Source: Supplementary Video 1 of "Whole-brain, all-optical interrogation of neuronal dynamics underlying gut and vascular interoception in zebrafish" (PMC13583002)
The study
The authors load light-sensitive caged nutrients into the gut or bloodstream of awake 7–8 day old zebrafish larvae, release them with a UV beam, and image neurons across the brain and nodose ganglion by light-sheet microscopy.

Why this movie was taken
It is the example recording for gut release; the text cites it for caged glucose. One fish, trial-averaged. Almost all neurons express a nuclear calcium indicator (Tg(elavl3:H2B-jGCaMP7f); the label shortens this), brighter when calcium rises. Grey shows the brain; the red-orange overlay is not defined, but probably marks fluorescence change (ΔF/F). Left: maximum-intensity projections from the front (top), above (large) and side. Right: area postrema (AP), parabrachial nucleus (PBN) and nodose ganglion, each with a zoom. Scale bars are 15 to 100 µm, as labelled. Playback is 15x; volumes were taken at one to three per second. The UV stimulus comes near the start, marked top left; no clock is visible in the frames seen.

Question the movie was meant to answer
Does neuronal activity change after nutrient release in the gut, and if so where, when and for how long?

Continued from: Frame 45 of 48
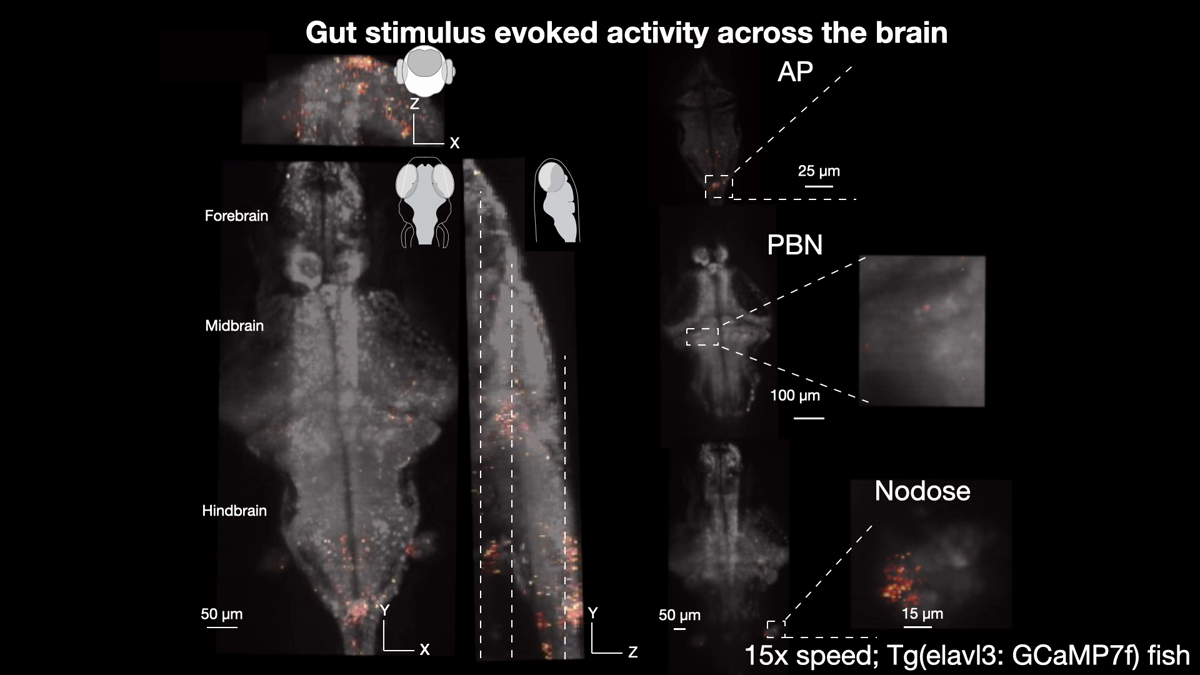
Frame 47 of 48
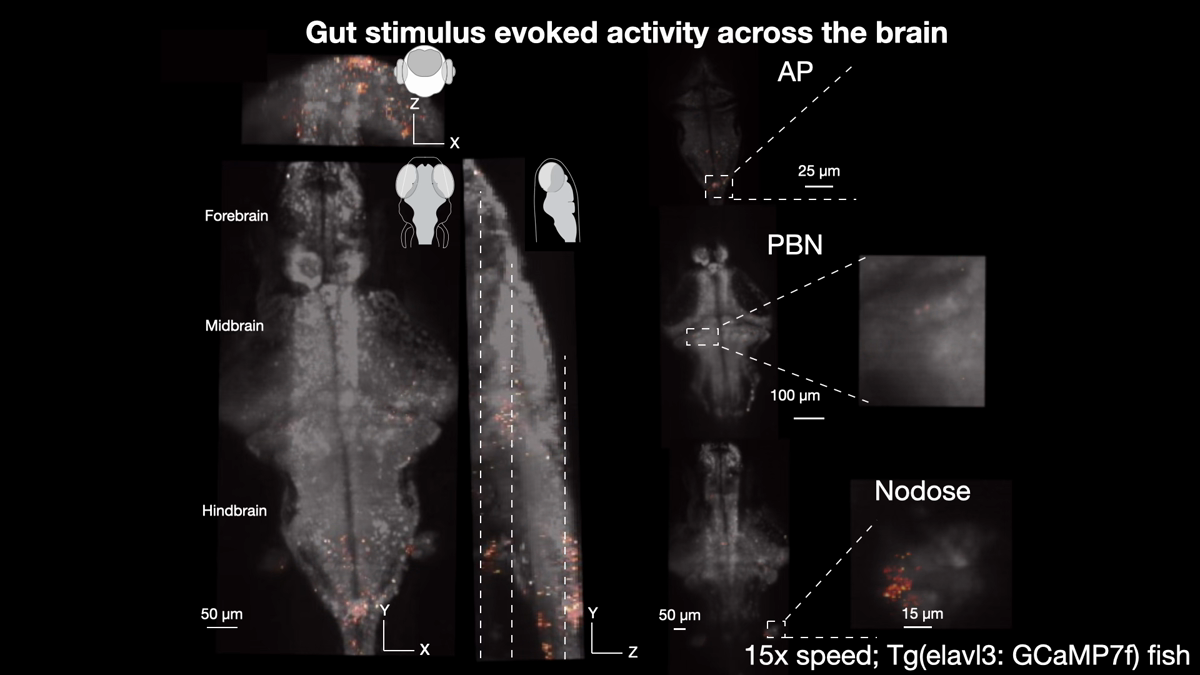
The visceral response is still in its low tail and is still falling everywhere, with the sensory ganglion and caudal hindbrain outlasting the parabrachial region. The magnified nodose group loses about a third of its signal within the same footprint, returning to about where it was before its brief gain, so that gain was probably fluctuation, not renewed gut drive. Even so, many nodose cells remain active while the last clear parabrachial neuron has faded to about the level of its weak partner. The parabrachial region therefore still falls quiet first, although its weaker starting signal could contribute alongside a relay threshold or inhibition.

In the whole-brain views, caudal hindbrain neurons, including those around the area postrema, lose roughly a third of what remained and the paired columns about half, while the small midbrain–hindbrain cluster fades toward nothing. Continued falling fits weakening vagal input or clearance of absorbed nutrient, with slow nuclear calcium decay stretching the tail. A small deep group at the hindbrain–spinal border, lit since the UV came on, is the exception and has not returned to baseline, so it seems unrelated to gut drive. Recovery remains incomplete as the recording nears its end, so the response's full duration is not captured.

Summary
Gut sensory cells are known from other work to pass nutrient signals to vagal neurons in the nodose ganglion, which reach the caudal hindbrain near the area postrema; parabrachial neurons relay visceral information forward. In this larva, these stations were nearly quiet at frame 1. During UV (frames 5–7), scattered midbrain midline, tectal and probable habenular neurons brightened, along with a small deep group at the hindbrain–spinal border that stayed lit to the end. By frame 8, with UV off, nuclear calcium had risen in the nodose, area postrema and parabrachial region. By frame 12 both nodose ganglia responded strongly, and by frames 14–17 paired columns beside the caudal hindbrain midline had been recruited. The response was level around frames 17–20. The parabrachial region and midbrain–hindbrain clusters declined first, by frame 26, while nodose and area postrema were nearly steady; all stations were falling by frame 29. In the midbrain, cells lit by UV faded early and a midline row that appeared after UV lasted longer, nearly gone by frame 35. The parabrachial region was nearly silent by frames 42–47, while nodose and caudal hindbrain neurons stayed weakly active but falling. Waning gut drive probably explains much of the decay, with an added loss at the parabrachial step. Times are frame numbers of 48, because no clock is visible and the frame interval is unknown; the picture refreshes only about every third frame, which limits timing.

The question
Partly. Neuronal activity clearly changes after the UV release: compare frame 1 with frames 8 and 14. It is concentrated in a subset of both nodose ganglia, the area postrema and caudal hindbrain columns, and clusters on both sides of the midbrain–hindbrain border, including the parabrachial region. It is established by frame 8, strong at frames 14–26, declining everywhere by frame 29 and incomplete in recovery at frame 47, so it outlasts the UV by most of the recording. The movie does not show the order of activation, the full duration or that nutrient is the cause. It has no UV-only or uncaged-compound control, shows one fish, and nuclear calcium lags firing.

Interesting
1. Parabrachial neurons begin to fade while the nodose is nearly steady (frame 26) and fall silent while nodose neurons remain active (frames 42–47). This could mean a relay threshold, inhibition or synaptic depression. Parabrachial cells matched to nodose cells in brightness also fade out by frame 42, so weakness alone does not explain it, but few cells could be matched and the mechanism is uncertain. Normalise each cell's raw ΔF/F decay to its peak, then use graded nodose stimulation while imaging a faster cytosolic indicator.

2. Midbrain–hindbrain clusters begin on both sides, but by frame 42 one side is almost silent while a small cluster persists on the other. The nodose ganglion on the longer-lasting side also stays active longer than its partner. This could reflect lateralised vagal input or uneven imaging. Confidence is low with one fish. Compare sides across fish, reverse the illumination, and ablate one nodose ganglion.

3. Area postrema cells decay unevenly: a group along one flank keeps its signal while midline core and caudal cells dim (frames 35–44). They may be distinct types, some driven by vagal input and others sensing absorbed nutrient. Confidence is moderate for the pattern, low for the cause, since some of the flank cells were among the brightest. Cut the vagus, compare gut with bloodstream release, and match responses to cell-type markers.

